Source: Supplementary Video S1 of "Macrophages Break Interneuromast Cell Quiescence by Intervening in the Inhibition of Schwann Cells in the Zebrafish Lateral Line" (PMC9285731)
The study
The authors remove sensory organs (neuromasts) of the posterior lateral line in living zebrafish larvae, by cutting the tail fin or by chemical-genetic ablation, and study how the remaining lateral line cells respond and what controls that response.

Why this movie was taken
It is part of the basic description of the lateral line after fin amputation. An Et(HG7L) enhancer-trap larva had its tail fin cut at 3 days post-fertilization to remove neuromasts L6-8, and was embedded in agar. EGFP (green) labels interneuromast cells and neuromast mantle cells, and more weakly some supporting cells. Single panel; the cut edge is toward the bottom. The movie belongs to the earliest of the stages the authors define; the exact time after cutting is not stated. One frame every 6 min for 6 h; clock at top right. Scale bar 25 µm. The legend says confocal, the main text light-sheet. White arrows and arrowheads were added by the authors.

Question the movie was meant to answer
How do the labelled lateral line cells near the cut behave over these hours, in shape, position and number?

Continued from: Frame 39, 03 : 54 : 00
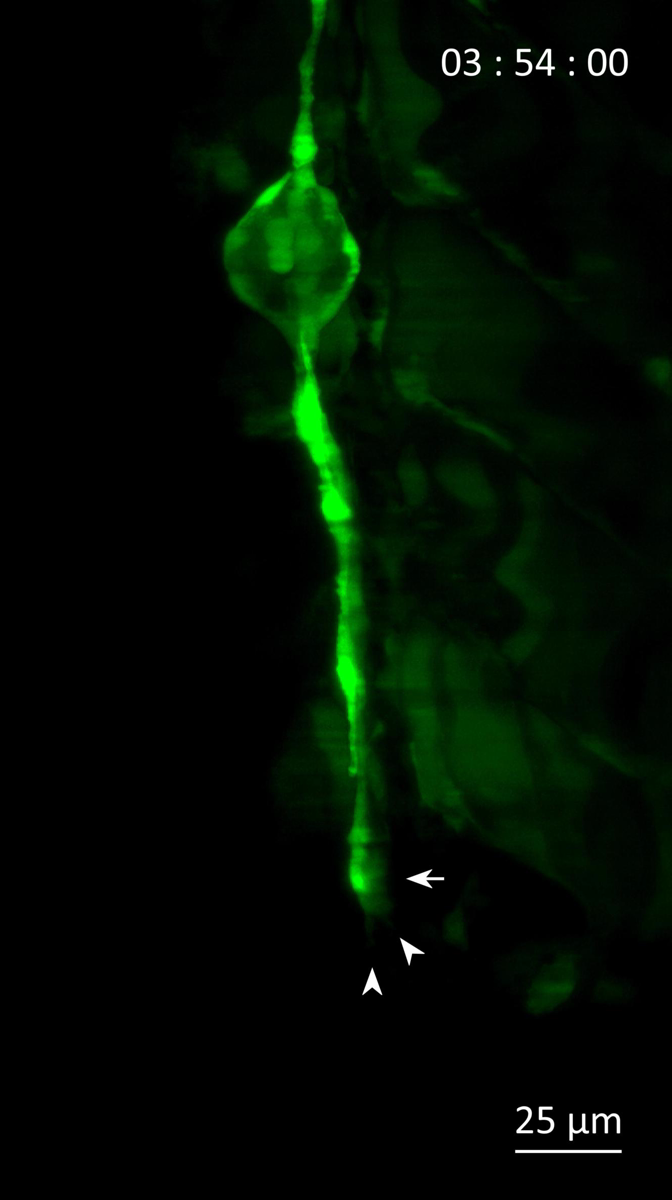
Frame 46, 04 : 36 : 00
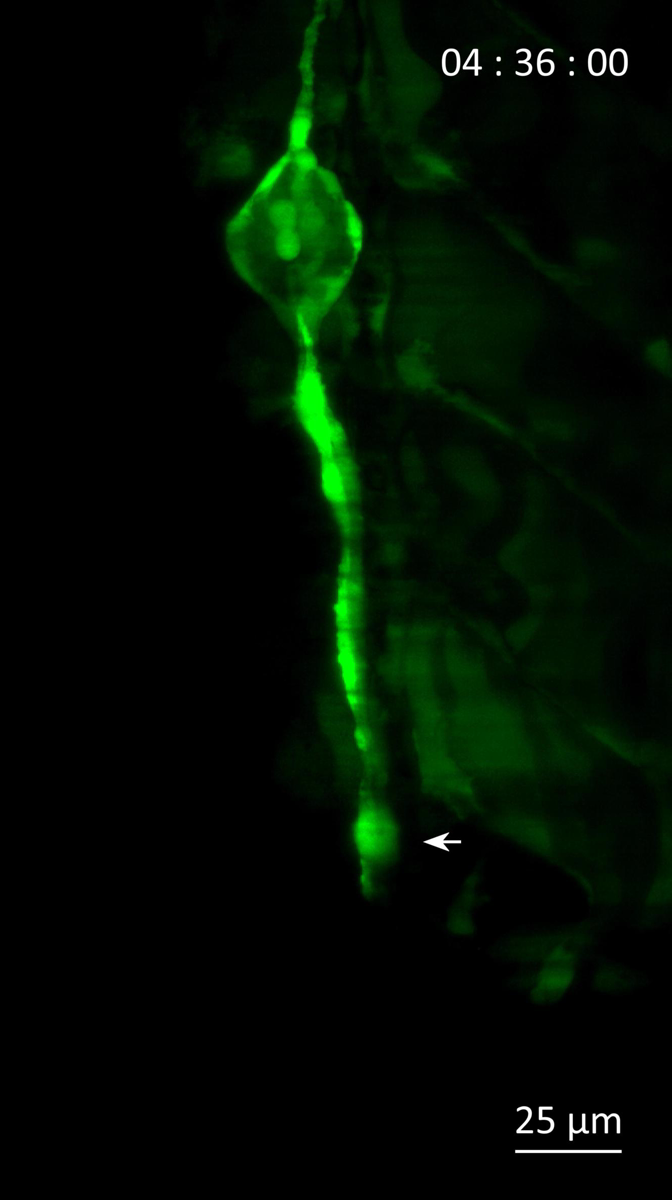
The leading interneuromast cell is gathering itself into a rounded body instead of advancing. Its thin side sheet is still present at 04:00 but has gone by 04:06. From 04:12 to 04:24 the cell body itself then bulges toward the same side, to about 12-13 µm across, while the filament ahead, still about 15 µm long at 04:12, is drawn in by 04:24. By 04:36 the bulge has smoothed and the cell is a compact body about 11 µm across, with a short stub toward the wound and no clear filament. Relative to nearby muscle, its swelling has shifted roughly 5 µm headward, so the preparation to advance that I suggested is not supported.

Loss of protrusive adhesion with rising cortical tension probably explains the rounding. It could also be rounding before mitosis, with the stub as a retraction fibre, but no chromosomes or cleavage are visible; early death is possible too, though the cell shows no fragmentation.

A thin, beaded process still links it to the cell behind. The chain cell that looked compact near the neuromast is elongated again without dividing. The mantle rim persists. Of the two rounded supporting-cell profiles already present, the one nearer the wound has brightened by about a quarter while the organ as a whole has not; this is not evidence of division, but the cell may be rounding up, moving into focus or gaining reporter.

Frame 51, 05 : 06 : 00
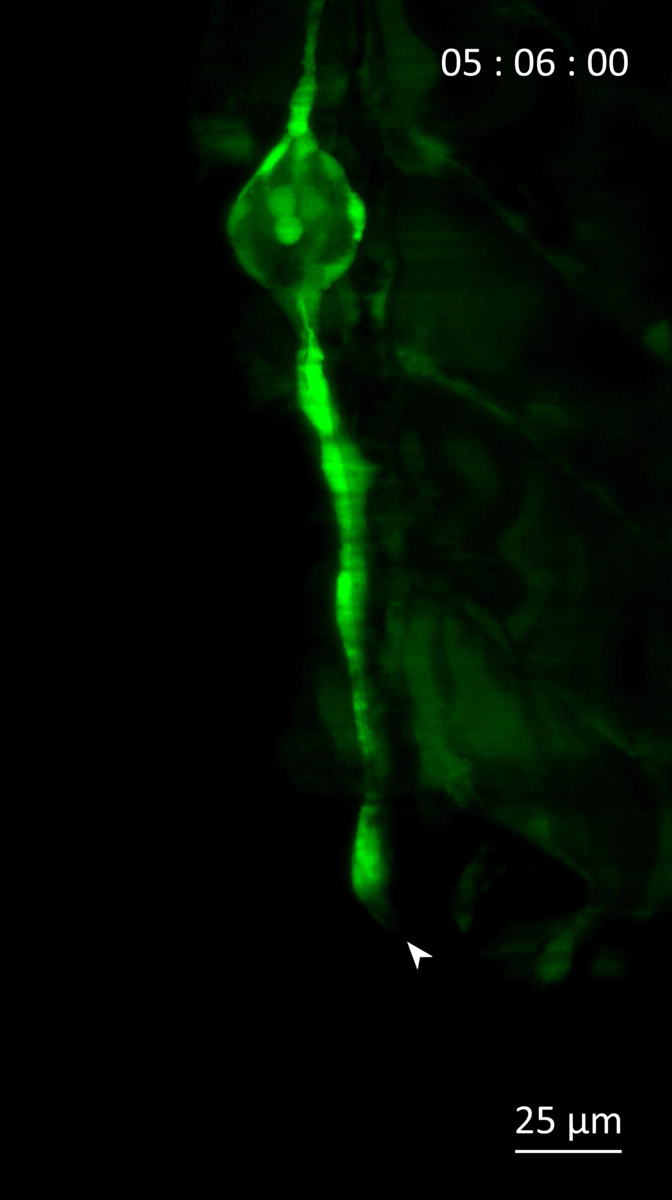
The last two interneuromast cells shift their contents in opposite directions: the leading cell re-extends toward the wound while its neighbour's swelling moves toward the neuromast. The leading cell's rounded body lengthens from about 04:42, and by 04:48 a very faint, curved process appears at the tip (arrowhead). By 04:54 the stub has merged into a broad, wedge-shaped front, and by 05:06 the cell is teardrop-shaped, with a faint filament ahead. Body and tip both end roughly 8 µm farther toward the wound relative to muscle, while organ and tissue drift slightly headward, so body drift cannot explain it. Renewed actin protrusion with better grip is likely, but this could be another phase of the back-and-forth cycle rather than sustained migration.

The neighbour's swelling shifts headward by roughly 8-15 µm, mostly by 05:06, so the two swellings are about 15 µm farther apart. The process between them is drawn out thin and dim, but probably intact. The neighbour's nucleus and cytoplasm are probably moving within a cell that keeps its contacts; whether the leading cell's advance stretches the link or the neighbour retracts on its own is not shown.

Recovery without cleavage or fragmentation argues against the mitotic rounding and early death I considered earlier. A chain cell nearer the neuromast bears a small side bulge, perhaps a protrusion. The mantle rim still encloses the supporting cells, with no visible division.

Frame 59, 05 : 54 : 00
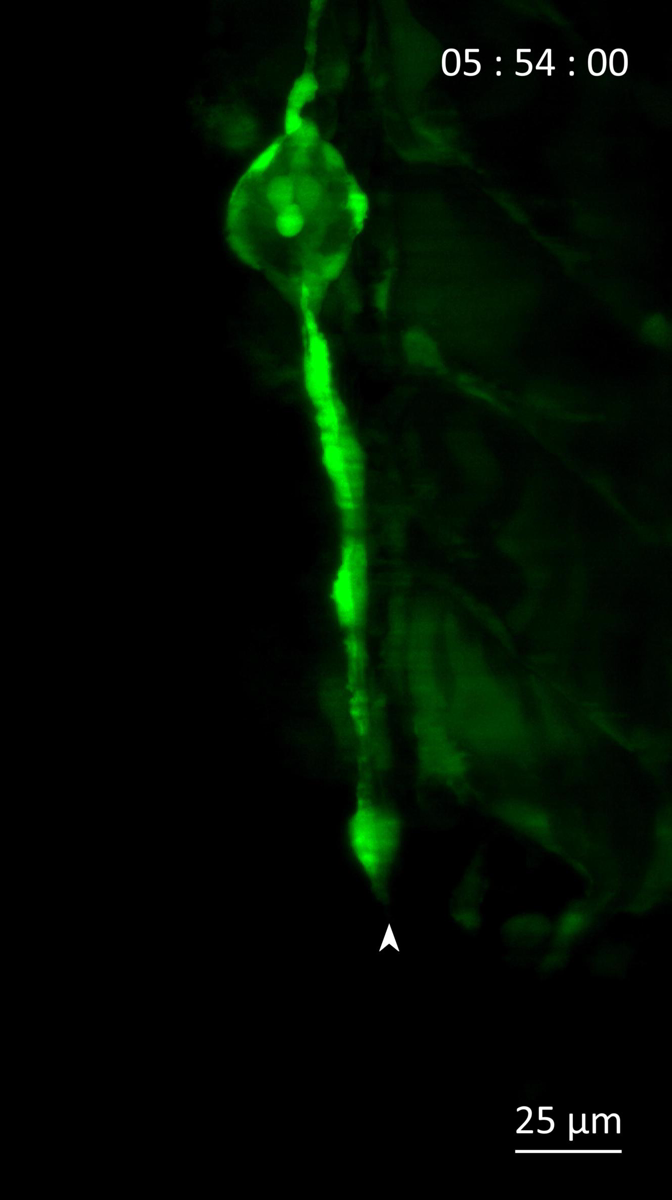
The leading interneuromast cell is again gathering its cytoplasm and probing with a thin filament instead of advancing. Its front loses its filament by 05:12, and its body becomes shorter and plumper, swelling to one side at about 05:18 at the authors' arrow. A faint filament then extends toward the wound from about 05:30, reaches farthest near 05:42-05:48, and has shortened by about 6 µm at 05:54. Body and tip end roughly 4 µm nearer the neuromast relative to muscle, which itself shifts only 1-2 µm, so about half of the previous advance has been given back. That advance was therefore largely another phase of the cycle, probably because protrusions still fail to gain lasting adhesion.

A thin, beaded process visibly links it to the cell behind, whose swelling stays at its new, more headward place. Farther up, one chain cell loses its side bulge while the next gains one, so shape changes are not confined to the tip. At the neuromast's head-side pole, labelled cytoplasm abruptly becomes compact and bent by 05:54, without visible cleavage. The supporting cells keep their arrangement, but the rounded one nearer the wound continues to brighten, to about three times the organ's typical level, without dividing. No labelled cell visibly divides, dies or leaves.

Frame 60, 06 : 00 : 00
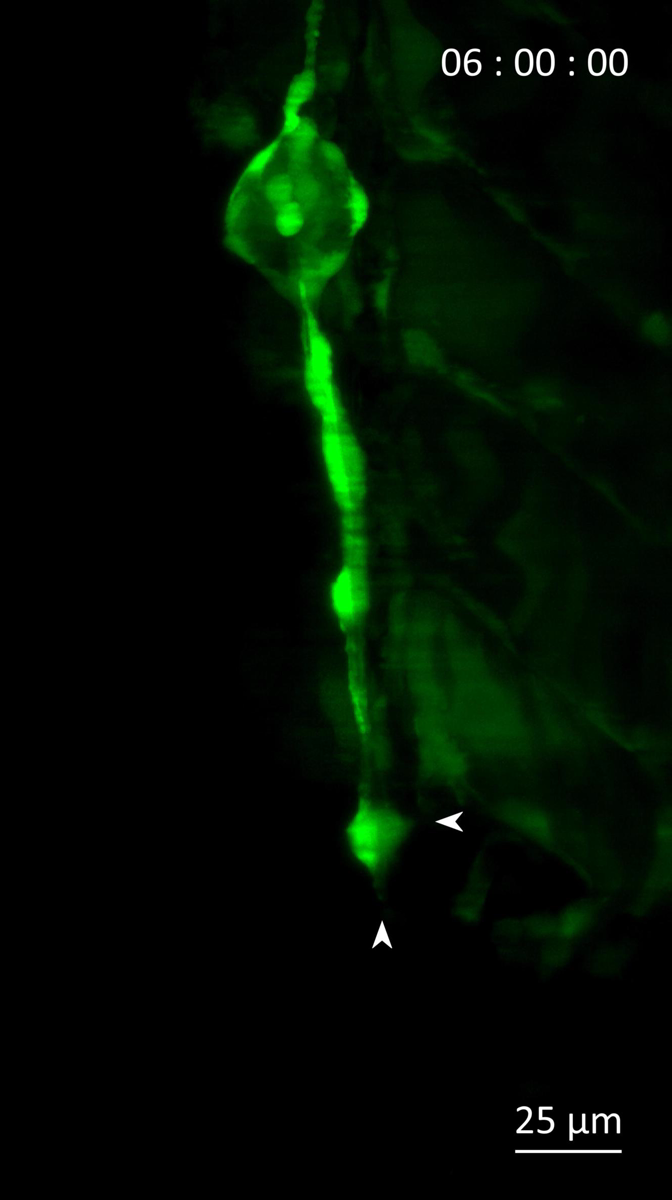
The leading interneuromast cell is now probing in two directions at once. In six minutes its flank pushes out into a pointed, weakly labelled protrusion about 3 µm long, marked by the new arrowhead, while a thin, faint filament still points toward the wound. Nearby muscle barely moves, so the cell itself is changing shape, probably as actin assembles at a second site. The side protrusion resembles the earlier broad one, suggesting that the cell has not settled on one front.

The link to the cell behind is dimmer again along part of its length, as it has been before without separation. That neighbour's swelling is more compact. The cytoplasm at the neuromast's head-side pole is still bent, though less sharply than six minutes ago, so both shapes are labile.

Over these six hours, the chain stays single-file and connected as far as can be seen. Its end cell repeatedly extends and retracts, and its tip finishes roughly 20-25 µm short of where it began relative to muscle. No labelled cell visibly divides, dies or leaves, and the neuromast keeps its place in the tissue: exploration with net shortening, without collective migration or regeneration yet.

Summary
Interneuromast cells link lateral line neuromasts; in other work they are held quiescent by Schwann cells, yet can form new organs when released [PMC4823859]. Here, amputation left one neuromast, probably L5, with a severed chain. For six hours, the leading interneuromast cell probes without invading the wound. Fine filaments extend and withdraw from the start, and a faint broader front is present through the first hour, spreading at 00:48-00:54. A wider sheet at 03:36-04:00 is followed by a bulge of the cell body at 04:12-04:24. The cell rounds by 04:36, re-extends by 05:06, then sends protrusions in two directions at 06:00. Actin turnover with unstable adhesion probably drives this.

The cycles are not balanced. Relative to nearby muscle, the tip ends roughly 20-25 µm nearer the neuromast: about 10 µm is lost in the first hour and a half, little until 03:18, and most of the rest by 04:24, with only partial recovery. The cell's centre moves only about 3 µm, so it has mainly shortened and compacted. The mantle cells continue to enclose the supporting cells.

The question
The movie answers this partly. Shape is clear: the leading cell changes from slender (00:00) through a thin taper (02:18) to rounded (04:36), then compact with side and forward protrusions (06:00). Position is fairly clear: there is no sustained advance toward the wound, the tip withdraws overall, and the neighbouring cell's swelling ends roughly 13-15 µm farther headward relative to muscle, much of that shift coming between 04:36 and 05:06. The chain stays single-file and probably connected, although its last link often fades to background. Number is less certain: I saw no division, death or departure, but touching cells without a nuclear marker cannot be counted reliably. The absence of migration so early fits other work, in which interneuromast cells accumulated at an injury from about 30 hours and extended caudally from about 48 hours [PMC4823859]. One larva without an uncut control cannot show that amputation causes the probing.

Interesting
First, the leading cell compacts while its neighbour's swelling moves the other way and a thin link between them persists or reappears. This could mean that contact restrains its advance; I am fairly confident of the compaction and the separation of the swellings, but not of the restraint. Label membranes and cadherin, cut the link by laser and see whether the cell migrates.

Second, shape changes also occur in the chain's other cells and at the neuromast's head-side pole, which bends by 05:54 and is only slightly less bent at 06:00. Injury signals or tension may reach beyond the tip, or this may be normal motility; after removal of a single neuromast, only the nearest interneuromast cells were reported to respond [PMC4823859]. Confidence is moderate for the changes and low for the cause; image uncut larvae and calcium or actin reporters.

Third, a rounded profile in the middle of the neuromast roughly doubles in brightness, mainly after 03:00, and its neighbour brightens less, while the organ as a whole dims slightly. A general change in signal cannot explain that. The cell, probably a supporting cell, may be raising reporter expression, rounding up before division, beginning to die, or moving into the plane of focus. Confidence is good for the brightening and low for the cause. Test with full z-stacks, a constant nuclear marker, and hair-cell, mitosis and death markers.

